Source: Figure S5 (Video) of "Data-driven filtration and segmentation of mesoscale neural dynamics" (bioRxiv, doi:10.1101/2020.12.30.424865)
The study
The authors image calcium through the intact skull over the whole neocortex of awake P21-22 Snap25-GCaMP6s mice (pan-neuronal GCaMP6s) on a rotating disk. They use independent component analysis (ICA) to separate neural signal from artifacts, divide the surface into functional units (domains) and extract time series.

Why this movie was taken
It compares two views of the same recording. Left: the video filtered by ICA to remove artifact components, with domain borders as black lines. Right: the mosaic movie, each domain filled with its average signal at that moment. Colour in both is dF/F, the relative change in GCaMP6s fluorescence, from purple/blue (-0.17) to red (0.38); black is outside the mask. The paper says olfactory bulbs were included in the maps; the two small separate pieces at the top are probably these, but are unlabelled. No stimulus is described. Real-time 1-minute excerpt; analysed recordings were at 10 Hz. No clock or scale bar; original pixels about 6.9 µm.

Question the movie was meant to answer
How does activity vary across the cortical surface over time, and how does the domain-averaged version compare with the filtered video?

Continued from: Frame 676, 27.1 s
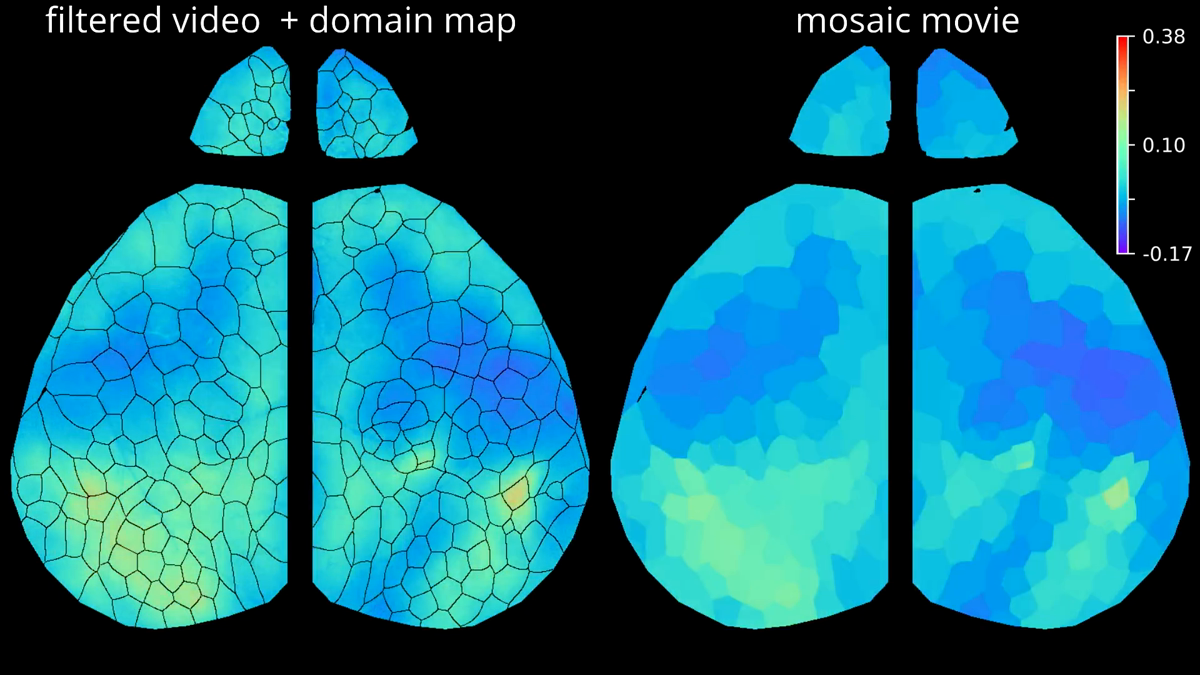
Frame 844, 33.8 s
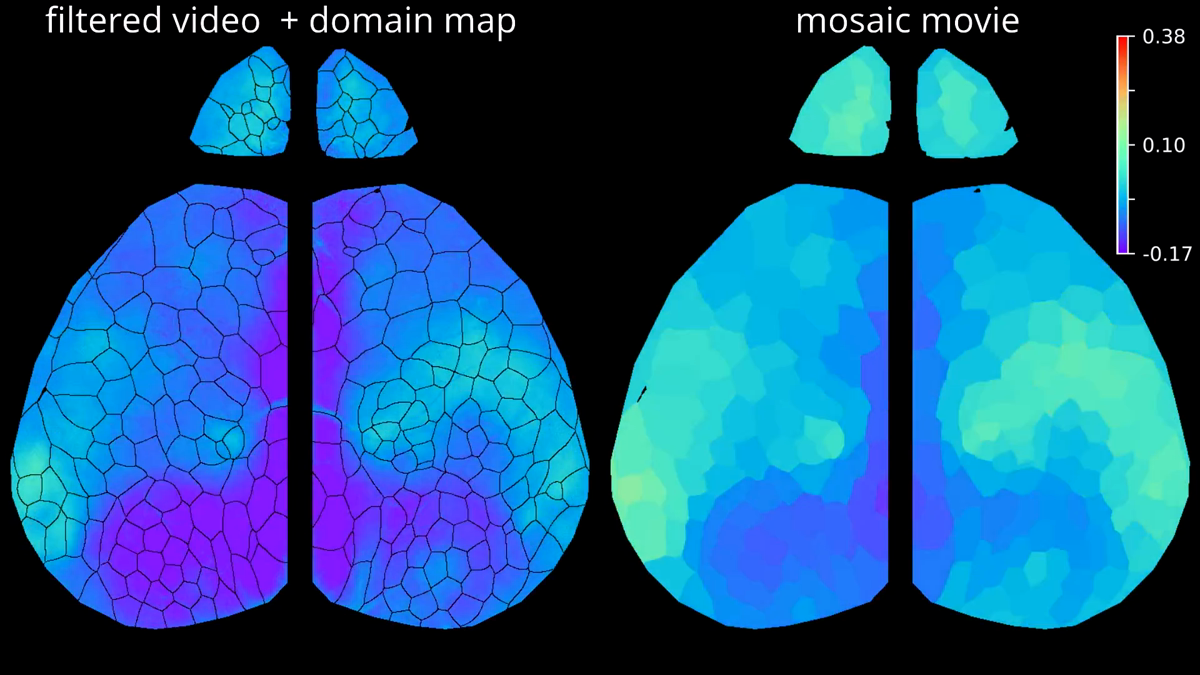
The cortex moves from one-sided posterior firing back to paired network events, ending with visual and midline territory strongly suppressed. Left posterior cortex, probably visual, peaks near the scale's top at 28.2 s and stays dominant for about half a second, while the right reaches only a modest level. By 29.3 s mirrored central foci, probably limb sensorimotor cortex, are active while right posterior cortex is low. Both anterolateral frontal areas then fire strongly at 30.4 s, more on the right (about 0.36 dF/F), perhaps motor or orofacial cortex around a movement, though none is shown. Posterior cortex ignites on both sides at 30.7 s, before that frontal activity has fully decayed. Posterior-parietal cortex then leads at 31.5 s, and right visual cortex peaks near the scale's top at 32.8 s as frontal cortex sinks.

Now the posterior domains that had recently been active sit at the bottom of the scale, together with cingulate-retrosplenial cortex, while lateral, probably somatosensory and auditory, cortex is closer to baseline. The left trough follows domain borders, so areas seem to be silenced as units as well as recruited. Withdrawn thalamic drive or local inhibition could contribute, though the whole-cortex mean is also low.

The mosaic blurs the patchy frontal peaks and makes the final trough shallower by about 0.06; its presumed bulbs rise too, again indicating an offset.

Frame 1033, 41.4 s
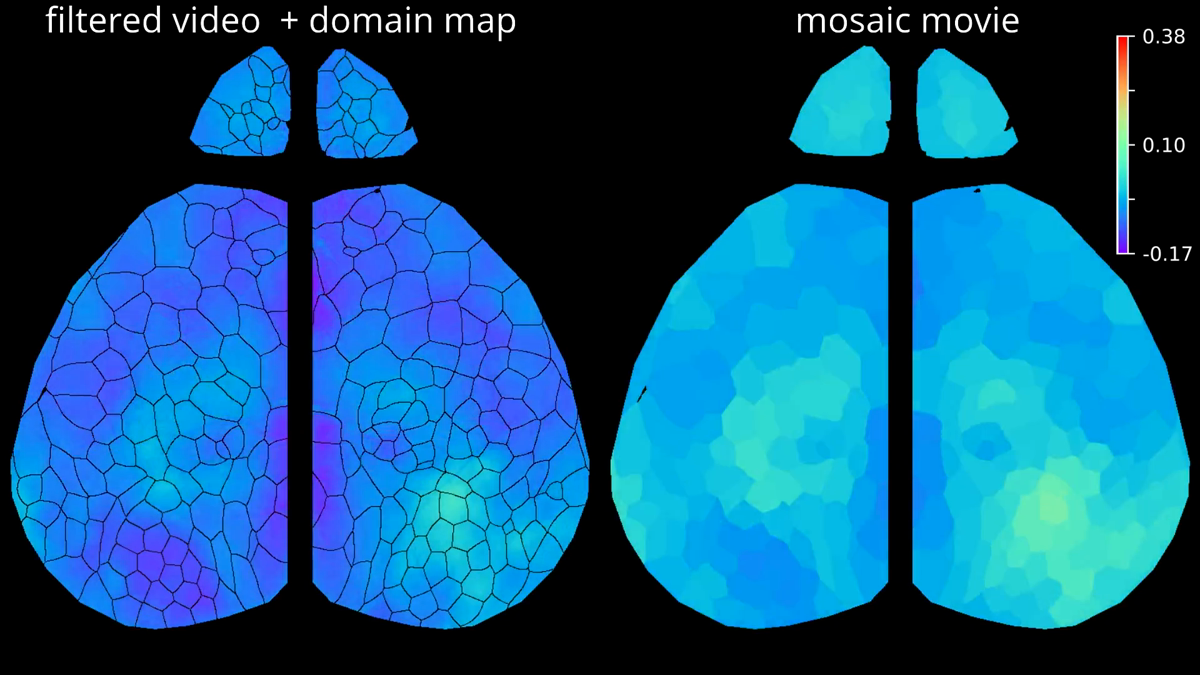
Visual cortex rebounds at once from its deep trough, the cortex enters a broad somatomotor state twice, and an intense bilateral visual event separates the two. Left visual cortex climbs from the scale's bottom to about 0.3 dF/F within 0.4 s, at 34.1 s, with the right close behind; both are active again at 34.6 s. Frontal and lateral cortex is then active on both sides at 36.3 s, and a similar but more central-lateral pattern appears at 40.1 s, each stopping at a mirrored edge in front of suppressed posterior cortex. The recurrence suggests a preferred network state, perhaps movement-related and bound by corticocortical and thalamic loops, though no behaviour is shown.

Between them that suppression reverses abruptly: both visual cortices rise from low to the top of the scale within about a quarter second, peaking at 37.3 s. As they fade, mirrored central foci, probably limb sensorimotor areas, are active at 37.6 s with right-dominant posterior cortex. At 38.8 s a small right parietal focus is active with a fainter left partner, and both frontal areas peak at 39.4 s. Thalamic bursts or release from inhibition could explain the rebounds; this is a guess.

Now the whole cortex is below baseline apart from a right posterolateral focus, perhaps higher visual cortex, and weak central activity. The mosaic keeps the recurring edge and the small parietal focus, but hides the shared drop, sitting about 0.05 higher at 41.4 s.

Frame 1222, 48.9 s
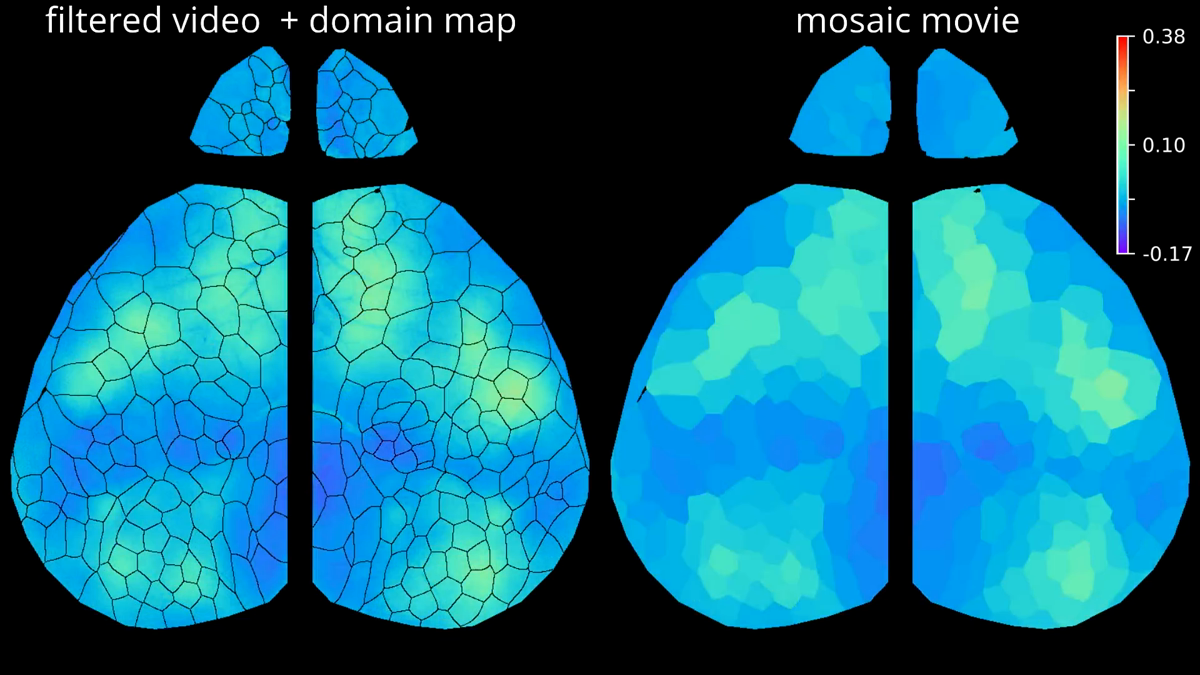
The cortex opens this interval with its largest medial event, which shifts backward and outward, and ends with two networks active together. From a low state, central-medial cortex rises on both sides at 41.7 s; activity fills the midline, probably retrosplenial cortex, to about 0.34 dF/F by 42.0 s, moves back along it, and by 42.4 s persists in posterolateral visual territory. This ordered shift over 0.7 s looks more like spread along connected areas than an instantaneous switch. Retrosplenial-visual axons could carry it, and retrosplenial and visual cortex share spontaneous 5-Hz bouts in adult mice [PMC12894671]; here the route is a guess. The left posterolateral focus stays near 0.3 at 42.6 s while mirrored lateral areas, perhaps whisker somatosensory cortex, are deeply low.

Anterolateral frontal cortex then builds to a left-dominant peak at 45.1 s, but by 47.7 s it is strongly low on both sides while central-parietal cortex is active. Visual cortex fires at 47.9 s, and activity is then strongest in more anterior central-medial cortex by 48.5 s.

Now paired frontomedial and lateral foci return, partly resembling 6.1 and 9.4 s, but both visual territories are active too, behind a quiet parietal-retrosplenial band. The motor-somatosensory network therefore does not require visual suppression.

The presumed bulbs rise slightly near 42.6 s and fall at 45.1 s in both views, so these are not just mosaic offsets, though a neuronal origin is unproven. The mosaic matches well now.

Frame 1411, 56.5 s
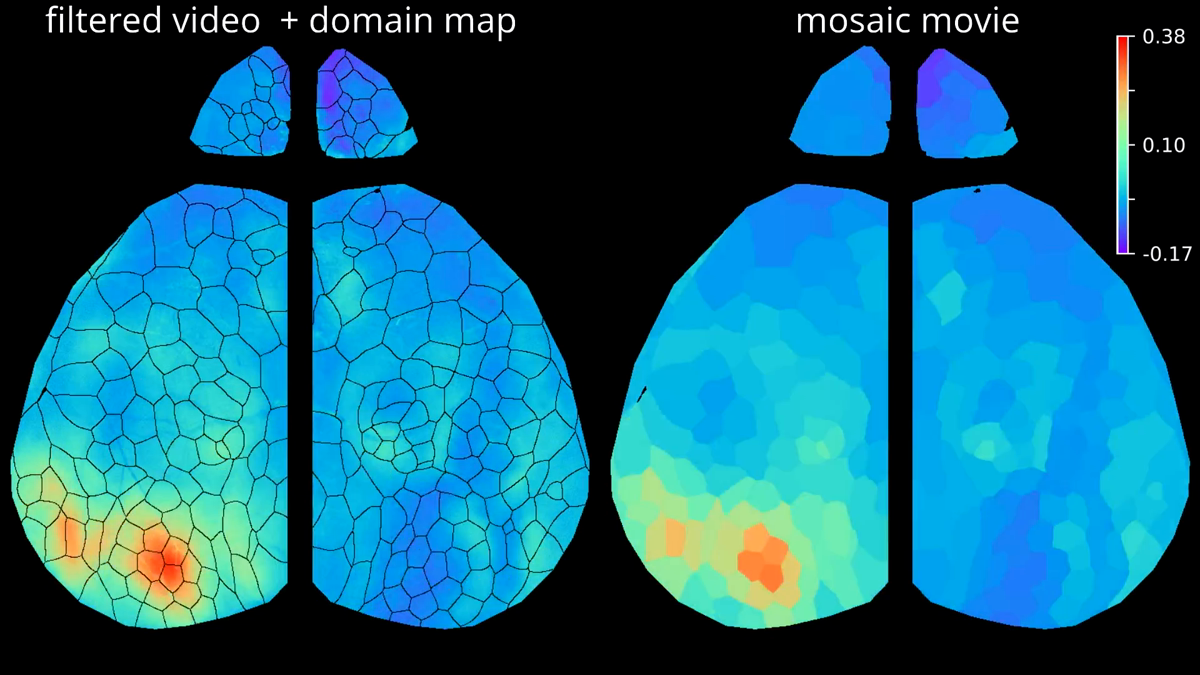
The cortex ends this interval with strong one-sided posterior firing, after both visual territories had fired together. Lateral-parietal cortex, probably somatosensory and association areas, is active on both sides at 50.2 s, and midline-parietal cortex briefly at 51.3 s. By 51.5 s activity is weak, and a compact patch in each posterior cortex, probably primary visual, is low. Near those sites, paired foci reach about 0.3 dF/F at 54.0-54.1 s together with midline retrosplenial cortex, while anterolateral frontal cortex is low. As they fade, a left far-lateral focus, perhaps auditory or lateral higher visual cortex, outlasts them at 54.4 s without a right partner. By 55.2 s retrosplenial cortex has fallen to the scale's bottom, leaving a hindmost right focus; frontolateral cortex then rises over low visual territories at 55.7 s.

The left far-lateral focus reappears by 56.0 s, and left visual cortex follows over the next half second, reaching about 0.34 now while right visual cortex is low. Lateral cortex may thus recruit visual cortex through corticocortical axons, or both may receive staggered thalamic input; order alone cannot decide. The same visual territory can join a bilateral event or be recruited from one side.

The mosaic keeps both left foci at lower peaks, but sits lower at 54.0 s, exaggerating the frontal trough. The presumed right bulb dips in both views, so a uniform offset cannot explain it.

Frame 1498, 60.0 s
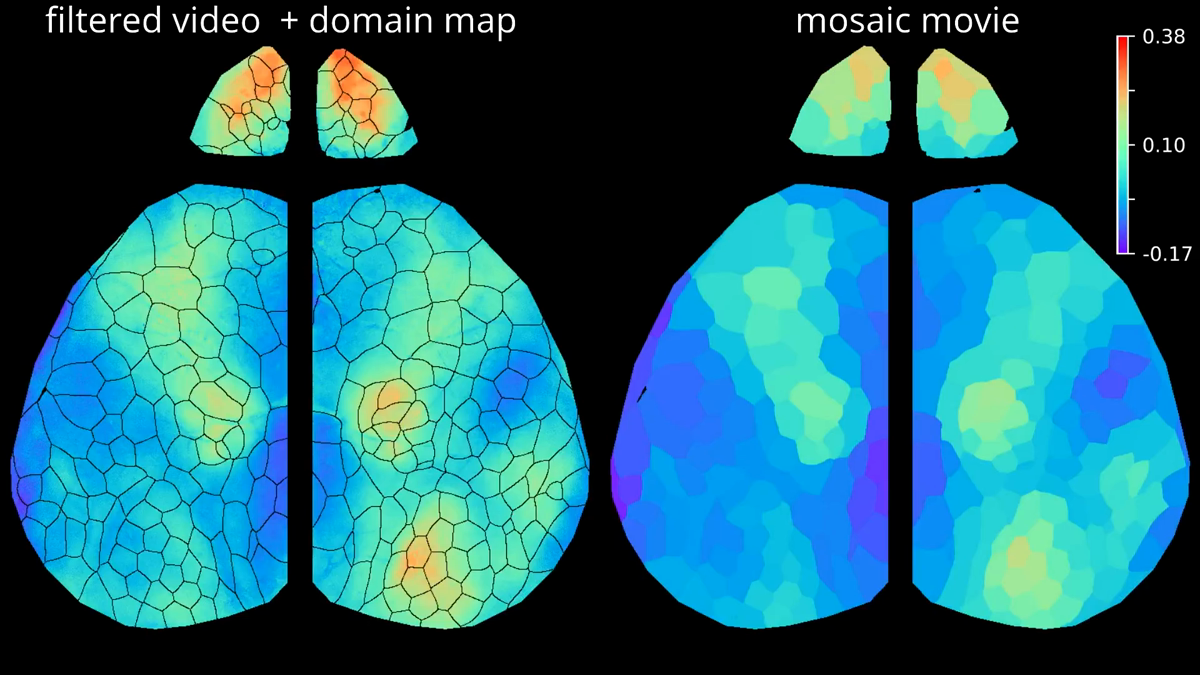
The cortex alternates between visual and frontal firing, but the last half second is dominated by a whole-field change that is probably not neuronal. Left visual cortex first grows to the scale's top at 56.7 s and the right joins more weakly, so the one-sided event becomes bilateral within about a quarter second. By 57.1 s the left has faded and right posterolateral cortex leads, with paired frontomedial and lateral foci. Left visual cortex is at its bottom by 58.3 s; the right is less low as both frontal areas build to a strong, mirrored peak at 59.0 s (about 0.34 dF/F). Posterior and retrosplenial cortex rebounds at 59.3 s, with mirrored troughs in probable motor cortex.

From 59.5 s nearly the whole cortex and both presumed bulbs sink together, the cortical mean reaching about -0.14 by 59.8 s. In the last sample everything jumps back: central foci, a right visual focus and both bulbs appear at once, the bulbs rising by 0.3 in about 0.1 s after barely exceeding baseline all minute. Sniffing with movement could activate bulbs, but such a common collapse and jump fits motion, blood flow or a filtering edge better. The mosaic's cortical mean stays nearly constant, hiding the collapse, although the final bulb rise appears in it too.

Across the minute, domain averages preserve where and when regional activity occurs, but not its peaks or shared level.

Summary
The awake juvenile cortex cycles through regional activity states. Neuronal firing and synaptic input load cells with calcium, and GCaMP6s reports the pooled signal. Regions here can rise or fall within 0.1-0.3 s, faster than this slow sensor alone would suggest, so a shared signal probably steepens some changes. Thalamic drive, local recurrence, callosal axons and arousal probably shape the patterns, but none was measured.

Activity begins frontolaterally (0.0 s), switches to posterior cortex by 2.9 s, peaks there on both sides at 3.7 s and flips back by 4.7 s. Posterior, probably visual, cortex then fires repeatedly: on both sides at 8.1 s and most intensely at 37.3 s, mainly on the right at 10.5 s and on the left at 28.2 s. Other states break a simple front-back opposition: broad somatomotor patterns at 36.3 and 40.1 s, a retrosplenial event at 41.8-42.0 s, and frontomedial with visual activity at 48.9 s. Many changes look like network replacement, but some are ordered shifts: medial activity moves backward and outward from 41.7 to 42.4 s, and a left far-lateral focus precedes visual cortex near 56.0 s. The final collapse and jump of the whole field, bulbs included, is probably an artefact.

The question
The movie largely answers this. Activity varies by region within fractions of a second: frontolateral cortex leads at 0.0 s, visual cortex at 37.3 s and retrosplenial cortex at 42.0 s. The domain-averaged version preserves these maps closely; the two views' spatial patterns correlate at about 0.96 in a typical frame. It loses two things. Peaks within domains are lower (0.25 to 0.19 dF/F at 0.0 s; 0.37 to 0.34 at 8.1 s). The shared level is also nearly gone: the whole-cortex mean varies about four times less in the mosaic, so it sits higher during common drops (33.8, 41.4 s) and lower during common rises (10.5 s). The presumed bulbs shift by the same offset, which indicates removal of a global mean rather than an effect of averaging within domains. The movie cannot validate the domains as functional areas or show what drives the activity.

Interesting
1. Visual cortex fires on both sides at 37.3 s but is strongly left-dominant at 28.2 s. Frontal areas stay almost perfectly paired across the minute (correlation about 0.97), visual areas less so (0.81), and far-posterolateral cortex much less (0.34). Pairing may therefore depend on the area. In adult somatosensory cortex, whisking lowers callosal activity and interhemispheric coupling [PMC8253780], so behaviour may set it too. The asymmetry is clear; the mechanism is a guess. Track whiskers, eyes and running, then silence callosal axons.

2. Retrosplenial cortex usually follows visual cortex (correlation about 0.7) and not frontal cortex, but at 42.0 s the midline peaks before posterolateral visual territory. It may sometimes lead visual areas. I am fairly sure of the order in this one event, less of the area's identity or a causal route. Register to an atlas, collect many such events, test their order with a faster sensor, and silence retrosplenial output.

3. From 59.5 s the whole field collapses, then the presumed bulbs jump by 0.3 in a single step. Sniffing could contribute, but motion, blood flow or a filtering edge is likelier; confidence in a neuronal origin is low. Compare the unfiltered video beyond the excerpt's end, add a calcium-independent reference channel, and record respiration and movement.

